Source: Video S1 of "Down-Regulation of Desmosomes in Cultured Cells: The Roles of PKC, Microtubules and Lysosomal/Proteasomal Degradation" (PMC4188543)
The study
The authors use cultured epithelial cells to study what happens to desmosomes, the junctions that join neighbouring cells, when extracellular calcium is chelated. They follow desmosomal proteins by microscopy and blotting, and test the part played by signalling and the cytoskeleton.

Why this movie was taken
To follow a desmosomal protein and the centrosome together in living cells, alongside staining of fixed cells. MDCK (dog kidney) cells stably express Dsc2a-YFP (green), a tagged desmocollin, one of the adhesion proteins of the desmosome. They were grown subconfluent for 24 hours, then transiently transfected with pericentrin-RFP (red), a centrosome marker, so not every cell need show red. After another 24 hours they were washed and put in low calcium medium (calcium-free medium with 3 mM EGTA). Single panel, spinning disc confocal, 63x objective, 37°C, one image every 2 min for about 3 hours; no clock or scale bar is visible in the frames supplied.

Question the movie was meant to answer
After calcium is removed, what happens over time to the cells and to the distribution of Dsc2a-YFP, and how, if at all, does its position relate to pericentrin-RFP?

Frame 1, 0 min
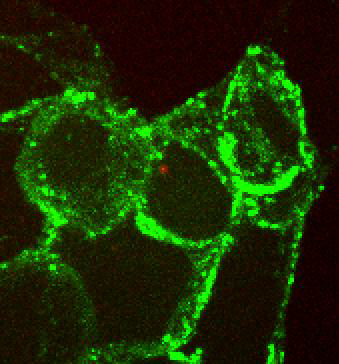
These MDCK cells are still joined as an epithelial island, with desmosomal cadherin concentrated where they touch. In a desmosome, desmocollins and desmogleins from adjoining cells bind across the gap, while plakoglobin, plakophilin and desmoplakin tie their tails to keratin filaments. The cadherin ectodomains need bound calcium to stay rigid and adhere, so EGTA should weaken the grip from outside. In other work, young desmosomes prove calcium dependent, whereas those in long-confluent sheets can become resistant; these recently plated, subconfluent cells probably have the sensitive kind. The experiment asks whether desmocollin then stays at the surface, disperses or is internalised, and whether it goes toward the centrosome, the usual organiser of microtubules.

At this first time point Dsc2a-YFP forms dense arcs and rows of puncta along shared borders, so contacts look largely intact, although the first minutes of chelation may already have passed. Finer puncta inside several cells and along free edges could be biosynthetic or recycling vesicles, or unpaired surface protein. One cell in the middle of the island shows a pericentrin-RFP focus, its centrosome, beside a large Dsc2a-poor area that is probably the nucleus. No Dsc2a cluster surrounds that focus; the strongest signal lies at the borders.

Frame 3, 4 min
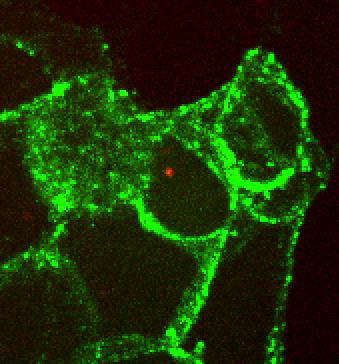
The cells are beginning to change shape while most desmosomal contacts still hold. In the cell left of the centrosome-marked one, Dsc2a puncta spread across the formerly dark centre, partly by 2 min and almost completely by 4 min. The protein is unlikely to have entered the nucleus. More probably the cell sank or tilted, so the optical section now grazes its upper membrane and the vesicles beneath it; a small focus shift could contribute, though neighbours keep their dark centres. This is therefore not good evidence of internalisation.

The thick Dsc2a arcs persist, so chelation has not yet dispersed these desmosomal clusters. The free edge above the middle cell has become a smoother concave arc, perhaps as actomyosin tension rises. The pericentrin focus still gathers no Dsc2a. It now lies inside the Dsc2a-poor area, so that area probably includes cytoplasm, or the centrosome sits over the nucleus, rather than being nucleus alone.

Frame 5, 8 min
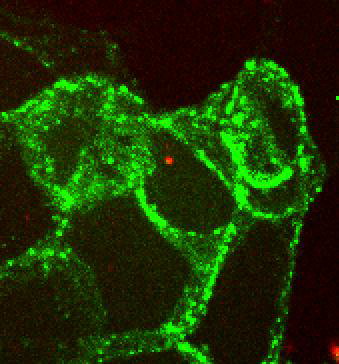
The cells are contracting and rounding while Dsc2a stays mostly at their borders, so shape is changing before any clear clearance of desmosomal cadherin. The left cell draws its free margin into a smooth convex outline, and the tip of the rightmost cell pulls back toward the island. Weaker adhesion would let actomyosin tension do this, though tension is not imaged here.

The left cell's Dsc2a-poor centre partly reappears by 8 min, which supports the earlier reading that its filling reflected cell height or focus rather than uptake. More puncta now lie inside the rightmost cell beside its persistent thick arc; they could be vesicles or a tilted membrane.

Some contacts may be loosening: the arc beneath the middle cell thins and breaks into puncta at its lowest part, and its upper right border narrows to a line apart from the neighbouring arc. Tilting borders could look similar. The pericentrin focus shifts slightly, roughly with its cell, and still gathers no Dsc2a.

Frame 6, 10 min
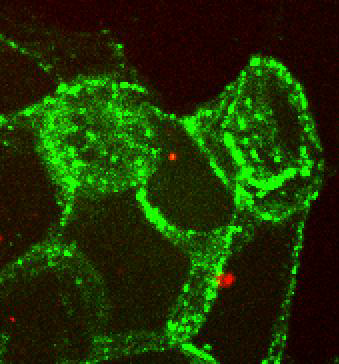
The left cell is rounding up quickly: its left and lower margins draw inward and Dsc2a puncta again cover its Dsc2a-poor centre. This filling has now come and gone, so it fits the section grazing the upper surface of a cell changing height better than steady uptake, although some of the larger puncta could be vesicles.

Rounding probably reflects cortical actomyosin pulling against weakened cadherin adhesion. The contacts resist unevenly. The thick Dsc2a arc beneath the middle cell persists, while that cell's upper margin toward the left cell thins to a sparse line. Between the two lower cells, the border now resolves into two rows of puncta with a paler strip between. The membranes may be parting, each keeping its Dsc2a, but a tilting border would look similar.

The middle cell's pericentrin focus still gathers no Dsc2a. The much larger pericentrin-channel body newly beside the lower border is too big and sudden to call a centrosome; it may be floating debris or an aggregate.

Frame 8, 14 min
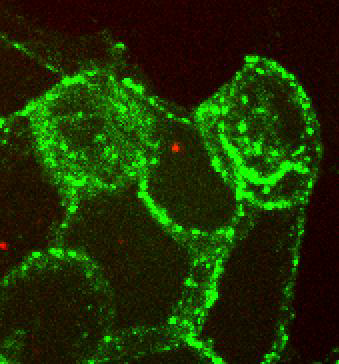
The island is still contracting, and its contacts are thinning unevenly rather than letting go. The Dsc2a arc beneath the middle cell becomes narrower and its lower end more beaded, while that cell's border toward the right breaks into shorter segments. Calcium-starved cadherins could be losing their partners and letting clusters fragment, though tilting borders may contribute. The rightmost cell keeps its thick inner arc, so any loss of adhesion is not synchronous.

In the left cell, Dsc2a covering the centre thins again by 14 min, which further argues against steady uptake. The puncta inside the rightmost cell persist and some look coarser; they may be vesicles, but their origin is not visible. Between the two lower cells, the double row remains without a clear gap, so separation is still unproven.

The pericentrin focus shifts slightly toward the free edge and gathers no Dsc2a. The large pericentrin-channel body was gone by 12 min, which favours drifting debris.

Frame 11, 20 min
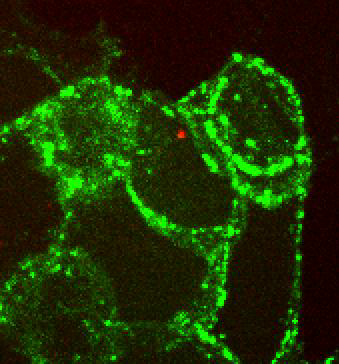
The cells are still rounding and drawing together, and the desmosomal clusters are regrouping more than disappearing. In the rightmost cell, the thick Dsc2a arc extends upward into an almost closed inner contour by 18 min; by 20 min the flank facing the middle cell breaks into short dense segments while the lower part of the arc stays continuous. This inner contour within an outer one suggests a rounded cell body overlapping a flatter neighbour or its own skirt. The partial breakage would fit clusters fragmenting as calcium-starved cadherins lose partners, or a border folding through the optical section.

Its internal puncta become fewer, leaving a few coarse ones, so the earlier rise is not steady vesicle accumulation. The left cell's Dsc2a gathers into coarser peripheral clumps, while the arc beneath the middle cell holds. The double row between the lower cells narrows, favouring a tilted border over parted membranes.

The middle cell's centrosome moves closer to its border with the rightmost cell, partly because that border moves inward. No Dsc2a cluster forms around it.

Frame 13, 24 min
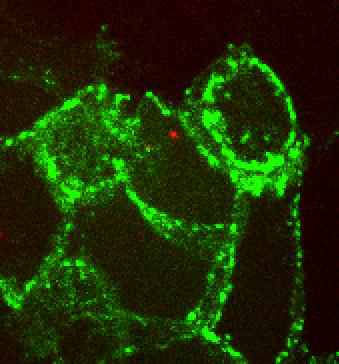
The rightmost cell is rounding into a compact body, with its desmosomal cadherin gathering around it. The Dsc2a clumps at its base draw up towards the inner arc until the space between them nearly closes, and its outer free margin smooths from separate clumps into a thin, curved line. Cortical contraction could pull these clusters together as the footprint shrinks. The short segments at 20 min partly rejoin, so border folding now explains them better than lasting fragmentation. The few coarse internal puncta persist without multiplying, giving no sign of mass uptake.

The left cell's free edge straightens and its Dsc2a condenses into a line, probably under tension. The arc beneath the middle cell spreads into a broader, beaded band by 24 min, which could mean a tilting border or two membranes beginning to separate.

The pericentrin focus moves slightly away from the rightmost cell, ending the earlier approach, and still gathers no Dsc2a.

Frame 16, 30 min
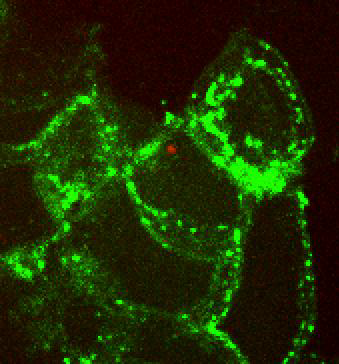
The cells now seem to be pulling their desmosomal cadherin inward from their edges. In the left cell, the Dsc2a clumps along the lower margin merge into a coarse mass set back from a faint outer edge. The rightmost cell's basal clumps fuse into one dense band, while its smooth outer line breaks into rows of puncta inside a thin, Dsc2a-poor skirt, so the consolidation seen at 24 min did not last. Rounding cell bodies above flatter skirts would look like this, probably driven by cortical contraction.

The arc beneath the middle cell splits progressively into a beaded inner row and a thinner outer line, joined at their left end. This strengthens the case for membranes parting and each keeping some Dsc2a, though a sloping border remains possible.

The middle cell draws in its upper margin, where Dsc2a condenses into a short bar. The centrosome shifts the same way and now lies beside this bar, but the bar follows the cell edge, so this proximity does not show recruitment to pericentrin. The rightmost cell's few internal puncta gather into a coarser clump, possibly vesicular.

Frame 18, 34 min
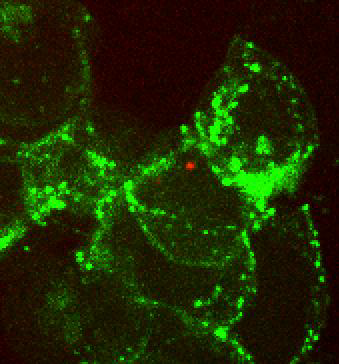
The island is now coming apart at its left side, the clearest loss of cell-cell contact so far. A small Dsc2a-free hole beneath the left cell widens at 32 min, and by 34 min the beaded bridge to its lower-left neighbour is gone, leaving an open gap with one isolated punctum. Dsc2a remains as clumps on the left cell and as a dense bar and beaded margin on the cells facing it, so calcium-starved adhesion probably fails under contractile pull while each membrane keeps its share. The rightmost cell's base also draws away from the outer margin below it, leaving only short strings of puncta on the inner side.

The two lines beneath the middle cell persist, while the inner row between the lower cells breaks into clumps set back from the border; these could be retracted membrane or internalised clusters. The rightmost cell's internal clump coarsens.

The centrosome moves away from the upper-margin Dsc2a bar, so their proximity at 30 min was transient, and no Dsc2a surrounds it.

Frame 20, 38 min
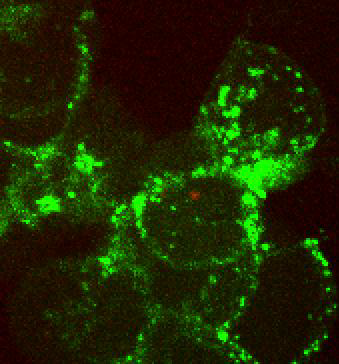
The middle cell is now rounding, and its desmosomal cadherin draws into a tighter ring around the cell body. Its upper Dsc2a line moves inward and becomes clumpier, while a faint Dsc2a-poor skirt stays behind at the free edge, so this looks like cortical contraction pulling clusters inward rather than the whole edge retracting. Dsc2a also thickens at its left corner and, mostly by 38 min, down its right side below the neighbour's dense band.

The inner row beneath this cell breaks into a few scattered puncta while the outer line persists. That weakens my parted-membranes reading; the puncta could be vesicles or fragments of a folded membrane.

The gap beneath the left cell widens as its Dsc2a condenses into compact clumps. The lower right cell also draws away from the rightmost cell, leaving a thin upper outline.

The centrosome moves inward with the upper border and dims, probably by leaving the focal plane. No Dsc2a gathers around it.

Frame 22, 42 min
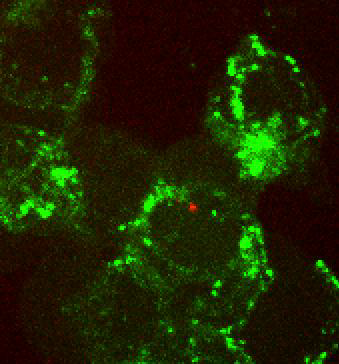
The rightmost cell is now losing its desmosomal contact with the middle cell. At 40 min, the dense Dsc2a band between them has split, leaving only a faint strand between the two sides. By 42 min that strand is gone, Dsc2a has condensed into a compact mass at the rightmost cell's base, and another cluster remains on the middle cell's right side. Each cell therefore keeps a share, probably because contraction pulls apart adhesions already weakened by calcium loss. Faint Dsc2a-poor cytoplasm still lies between them, so thin skirts may remain in touch.

The left cell also draws away from the middle cell as its clumps shift inward. They could be internalised clusters or surface membrane on a rounding cell; a single section cannot tell.

The middle cell's upper line is continuous at 40 min, but its right half fades by 42 min, leaving a cap at the left corner. The centrosome brightens, supporting the focal explanation for its dimming. It lies near the cap and one small punctum, but Dsc2a does not cluster around it.

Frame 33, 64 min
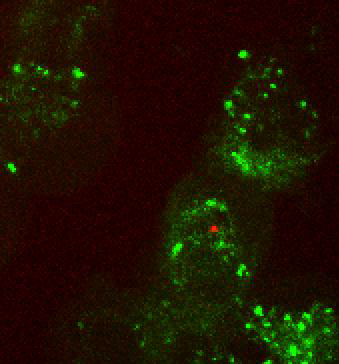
The island has now mostly come apart into rounded cells, and the middle cell's desmosomal cadherin is drawing inward around its centrosome. The left cell is parted from the middle cell by 50 min apart from a thin strand, gone by 56 min. A large smooth, Dsc2a-poor bulge on it at 48 min is gone by 50 min, and smaller lobes follow, probably blebs; the cell then leaves view. The lower right cell rounds and pulls away, leaving a string of Dsc2a puncta that breaks by 56 min, and takes most of the cluster I assigned to the middle cell's right side. One contact holds: two neighbours beyond the left cell still share a beaded Dsc2a border at 64 min.

In the middle cell, Dsc2a shrinks from a wide outline to a loose ring of clumps well inside a Dsc2a-poor rim. The pericentrin focus lies within this ring but is not covered by it. In calcium-depleted MDCK cells, other junction proteins also gather in central rings, and in gut epithelial cells actin forms contractile rings (PMC1444913). Endocytosis with transport toward the centrosome would fit, but so would surface clusters pulled inward by actomyosin.

The rightmost cell's inner arc breaks into separate puncta by 60 to 64 min and its dense base mass becomes a dimmer crescent, suggesting cluster fragmentation or uptake, although changing height or bleaching could lower the signal.

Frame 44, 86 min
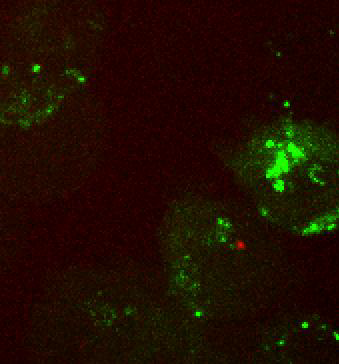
The middle cell is now gathering some of its desmosomal cadherin beside its centrosome, the first sustained association in this movie. A Dsc2a streak briefly overlaps the pericentrin focus at 66 min and is apart again by 68 min. Dsc2a clumps above and to the right of the focus then form a small group next to it by 76 min. The centrosome also moves past them, so the group ends on its other side; this is not simply Dsc2a travelling to a fixed centre. The group stays on that side, adjoining the focus or a small gap away, through 86 min. Internalised vesicles carried along microtubules by dynein would fit, as would actomyosin drawing clusters inward; neither is imaged. Other Dsc2a remains along the cell's left side, so the gathering is incomplete. A finger-like, Dsc2a-poor protrusion at 72 min is mostly withdrawn by 74 min, probably a bleb.

The rightmost cell becomes nearly spherical by 76 min, with peripheral beads around a dense inner mass, then its clusters rearrange abruptly. Rolling of a weakly attached cell, or changing height, may explain this better than transport, and no pericentrin-RFP marks its centrosome. Its base mass brightened again by 72 min, so the dimming at 64 min was not lasting loss. The border that held between the two neighbours breaks into three Dsc2a clumps by 70 min.

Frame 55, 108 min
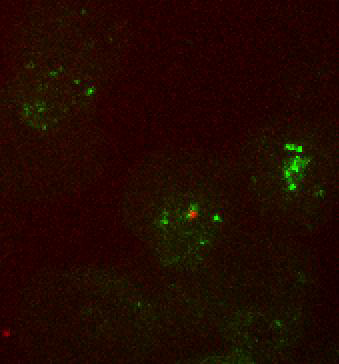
Desmosomal cadherin and the centrosome now come together in the middle cell, the closest association so far, but the cell turns as it happens. An arm of Dsc2a puncta points toward the pericentrin focus at 90 min and a gap separates them through 98 min. The arm touches the focus at 100 min, and Dsc2a partly overlaps it from 102 to 108 min. Between 98 and 102 min the cell slides sideways and three Dsc2a clumps pivot together from a steep row to a level one, by roughly 65 degrees, while the centrosome brightens as if coming into focus. A turn like this can bring structures from different depths into line, so the sudden meeting is weak evidence of transport. The overlap then lasts, well inside the cell outline, which does fit internalised vesicles held near microtubule minus ends. Several puncta remain apart, so the gathering is partial.

The rightmost cell loses its basal band and peripheral beads from view while its inner mass persists as a compact central cluster of clumps. Dsc2a may have moved inward, but the haze also dims by 104 to 108 min and the cell shifts, so focus, rolling or flattening could contribute. Without a pericentrin signal here, the cluster cannot be called centrosomal.

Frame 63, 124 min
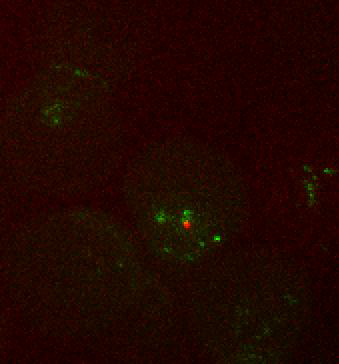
The middle cell keeps a small pool of desmosomal cadherin beside its centrosome, but the gathering has stalled rather than progressed. Overlap with the pericentrin focus continues through 112 min and is lost by 114 min, when Dsc2a forms a cap above it; a slight gap shows at 116 and 120 min, while the group touches the focus at 118 and from 122 to 124 min. Holding this place as the focus shifts favours vesicles retained near microtubule minus ends, although whole-cell movement could carry both. The puncta to the left, right and below stay apart, so much of the visible Dsc2a has not been delivered there. The centrosome and these puncta occupy the lower part of a now rounder cell; its Dsc2a-poor upper part may hold the nucleus.

The rightmost cell's dense cluster dwindles to a sparse chain, mostly by 114 min, while shifting outward. Such rapid loss fits a detached cell drifting or leaving focus better than degradation. The two neighbours that kept a contact still lie together, but their shared border is down to a few faint Dsc2a puncta; the lower of the two condenses other puncta into a compact patch, with no marked centrosome to compare.

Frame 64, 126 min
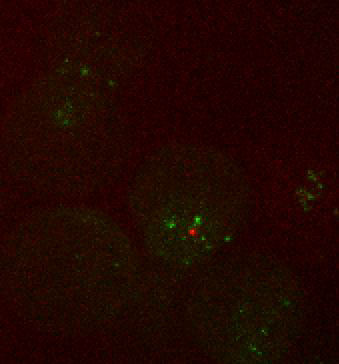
The middle cell still holds a small pool of desmosomal cadherin around its centrosome, with no clear further gathering. The brighter Dsc2a clump that touched the pericentrin focus from above at 124 min now lies up and to its right, joined only by faint signal, while two small puncta come into view just below on either side. The larger puncta shift right together, farther than the centrosome does, so the cell has probably rolled or slid a little, carrying structures at different depths by different amounts. The Dsc2a is therefore near the centrosome but not fixed to it, and the new puncta could be arriving vesicles or simply ones brought into the section.

Puncta also sharpen in the lower right cell and in the paired neighbours, which favours a small focus change over simultaneous transport. The rightmost cell's sparse chain becomes a fuller cluster again, supporting the earlier view that its fading was not degradation.

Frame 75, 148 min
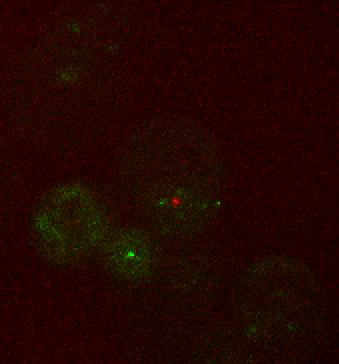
The two lower cells now change shape dramatically, probably because their contracting cortex squeezes cytoplasm into large bulges. The lower left cell shrinks from a broad dim disc to a compact body by 134 min, then by 140 min becomes a large lobe with a Dsc2a-poor centre, probably the nucleus, joined to a smaller lobe holding a dense Dsc2a spot. The lower right cell grows a bulge from 136 min, which lies on a different side by 144 min. Such mobile, unequal lobes fit giant blebs of weakly attached cells better than division; early cell death is possible. Their brighter diffuse Dsc2a probably reflects compaction or height, not synthesis.

The middle cell stays round. Its Dsc2a touches the pericentrin focus at 134 to 136 min. From then to 144 min a weak Dsc2a signal coincides with the focus while the brighter puncta lie apart; by 146 min it is gone and Dsc2a flanks the focus closely at 148 min. Proximity therefore persists but fluctuates, and outlying puncta remain. The rightmost cell's cluster disappears by 134 min, probably by drifting away.

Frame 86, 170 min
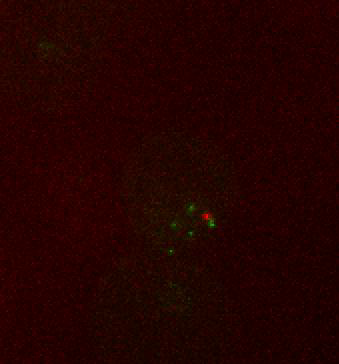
The middle cell keeps its desmosomal cadherin in a few discrete puncta on the centrosome's side of the cell, but the partners closest to the centrosome change. A Dsc2a punctum adjoins the pericentrin focus at 150 min, and from 152 to 158 min a faint one coincides with it while the brighter puncta lie clearly apart. A punctum then sits beside the focus at 160 to 162 min, another touches its opposite side at 164 min, and by 170 min one abuts it from below. Several others surround it at a distance, and little Dsc2a marks the rest of the cell outline. This fits internalised Dsc2a held loosely in the pericentrosomal region, probably by microtubule motors, rather than bound to the centrosome. Cell rolling through a single section could also reshuffle them, and the lowest punctum, near the cell margin, may still be at the surface.

The lower left cell's two lobes vanish together between 152 and 156 min, leaving haze and one drifting punctum. One weakly attached cell lifting out of focus explains this better than Dsc2a degradation. The paired neighbours also lose puncta from view as they shift.

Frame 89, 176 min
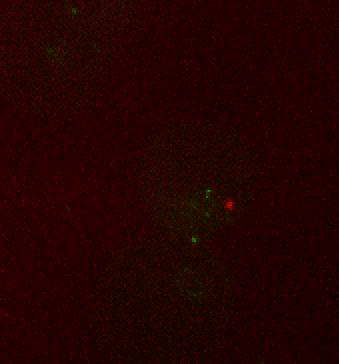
The middle cell still keeps its few desmosomal cadherin puncta on the centrosome's side, but the close contacts come apart again. The Dsc2a punctum that abutted the pericentrin focus is separate by 172 min, when a different one lies almost against the focus on its other side. At 174 min the puncta form a loose ring around it, and by 176 min the nearest is clearly apart, with one neighbour lost from view.

In that last step the whole cell shifts sideways and most puncta travel with it, but the centrosome moves farther. Rolling, with structures at different depths displaced unequally, explains this better than two minutes of motor transport. It supports a loose pericentrosomal pool, probably endocytic, rather than Dsc2a bound to the centrosome. The lowest punctum stays at the cell's edge facing its lower neighbour, so not all Dsc2a has gathered; whether it is internal is unclear.

The other cells' faint puncta reshuffle within their haze, without an identifiable centrosome. No intercellular desmosomal line re-forms, so the separation persists.

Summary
Desmosomes join these MDCK cells through cadherins, including Dsc2a, whose adhesion needs extracellular calcium, while cortical actomyosin, not imaged here, probably supplies the pull. At 0 min dense Dsc2a-YFP lines the shared borders. From 4 to 30 min the cells contract and round while most border Dsc2a persists, so shape change precedes its clearance. Contacts then fail unevenly: the left side opens at 34 min, the middle and rightmost cells part by 42 min, and most of the island is rounded cells by 64 min, though two neighbours still share a Dsc2a border that breaks up only slowly. Smooth Dsc2a-poor bulges, probably blebs, come and go from about 48 min and become large lobes in the lower cells at 136 to 148 min. Dsc2a remains on both sides of several gaps and condenses into clumps inside Dsc2a-poor rims. In the middle cell, a ring of clumps lies around the pericentrin focus by 64 min, a group sits beside it from about 76 min, and Dsc2a overlaps it from 100 to 112 min. After that, contact comes and goes until about 170 min, and by 176 min the few remaining puncta lie apart from it. Internalisation with microtubule transport is likely, but rolling, focus changes and surface contraction also move the signal.

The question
The movie answers partly. It clearly shows loss of cell-cell contact, rounding, and Dsc2a-YFP leaving the borders for a few discrete puncta (compare 0, 38 and 124 min). In other work, chelation splits the desmosomes of subconfluent cells into halves that are then internalised (PMC2905707), which fits. The relation to the centrosome is suggestive: no accumulation during the first 42 min, a ring around the focus by 64 min, adjacency from 76 min, overlap from 100 to 112 min, faint coincidence at 134 to 144 and 152 to 158 min, and separation at 176 min. From 106 to 124 min roughly a third to a half of the cell's clustered Dsc2a in the section lies within about a tenth of a cell diameter of the focus. Yet the meeting at 100 to 102 min coincides with a turn of the whole cell, so it may partly be a change of view. This supports a loose, fluctuating pericentrosomal pool rather than stable colocalisation. It rests on one pericentrin-marked cell in a single optical section, without a membrane or endosome marker or untreated control, so internalisation and directed transport are not proven.

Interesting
First, Dsc2a remains on both sides of some gaps (34, 42 min), yet most of the cluster between the middle and lower right cells leaves with the latter by 64 min. Desmosomes may usually split but sometimes tear away whole. Confidence is low to moderate; mixing cells expressing differently tagged Dsc2a, with electron microscopy, would test it.

Second, Dsc2a clumps move inward faster than the cell edge (34 to 38 min), so actomyosin may gather clusters before any transport to the centrosome. In calcium-depleted epithelial cells, including MDCK, nocodazole stops other junction proteins gathering into central rings (PMC1444913), so microtubules may act early too. Confidence is moderate for the order, low for the mechanism; blebbistatin or nocodazole with live actin and microtubule markers would separate them.

Third, the Dsc2a visible by 124 min, at the centrosome and elsewhere, is far less than lined the borders at the start. Degradation is possible, but bleaching, rounding out of focus and drifting cells could explain it, and the early borders are too bright on this display to measure the loss, so confidence is low. Blotting with lysosomal or proteasomal inhibitors, whole-cell stacks and a bleaching control would test it.

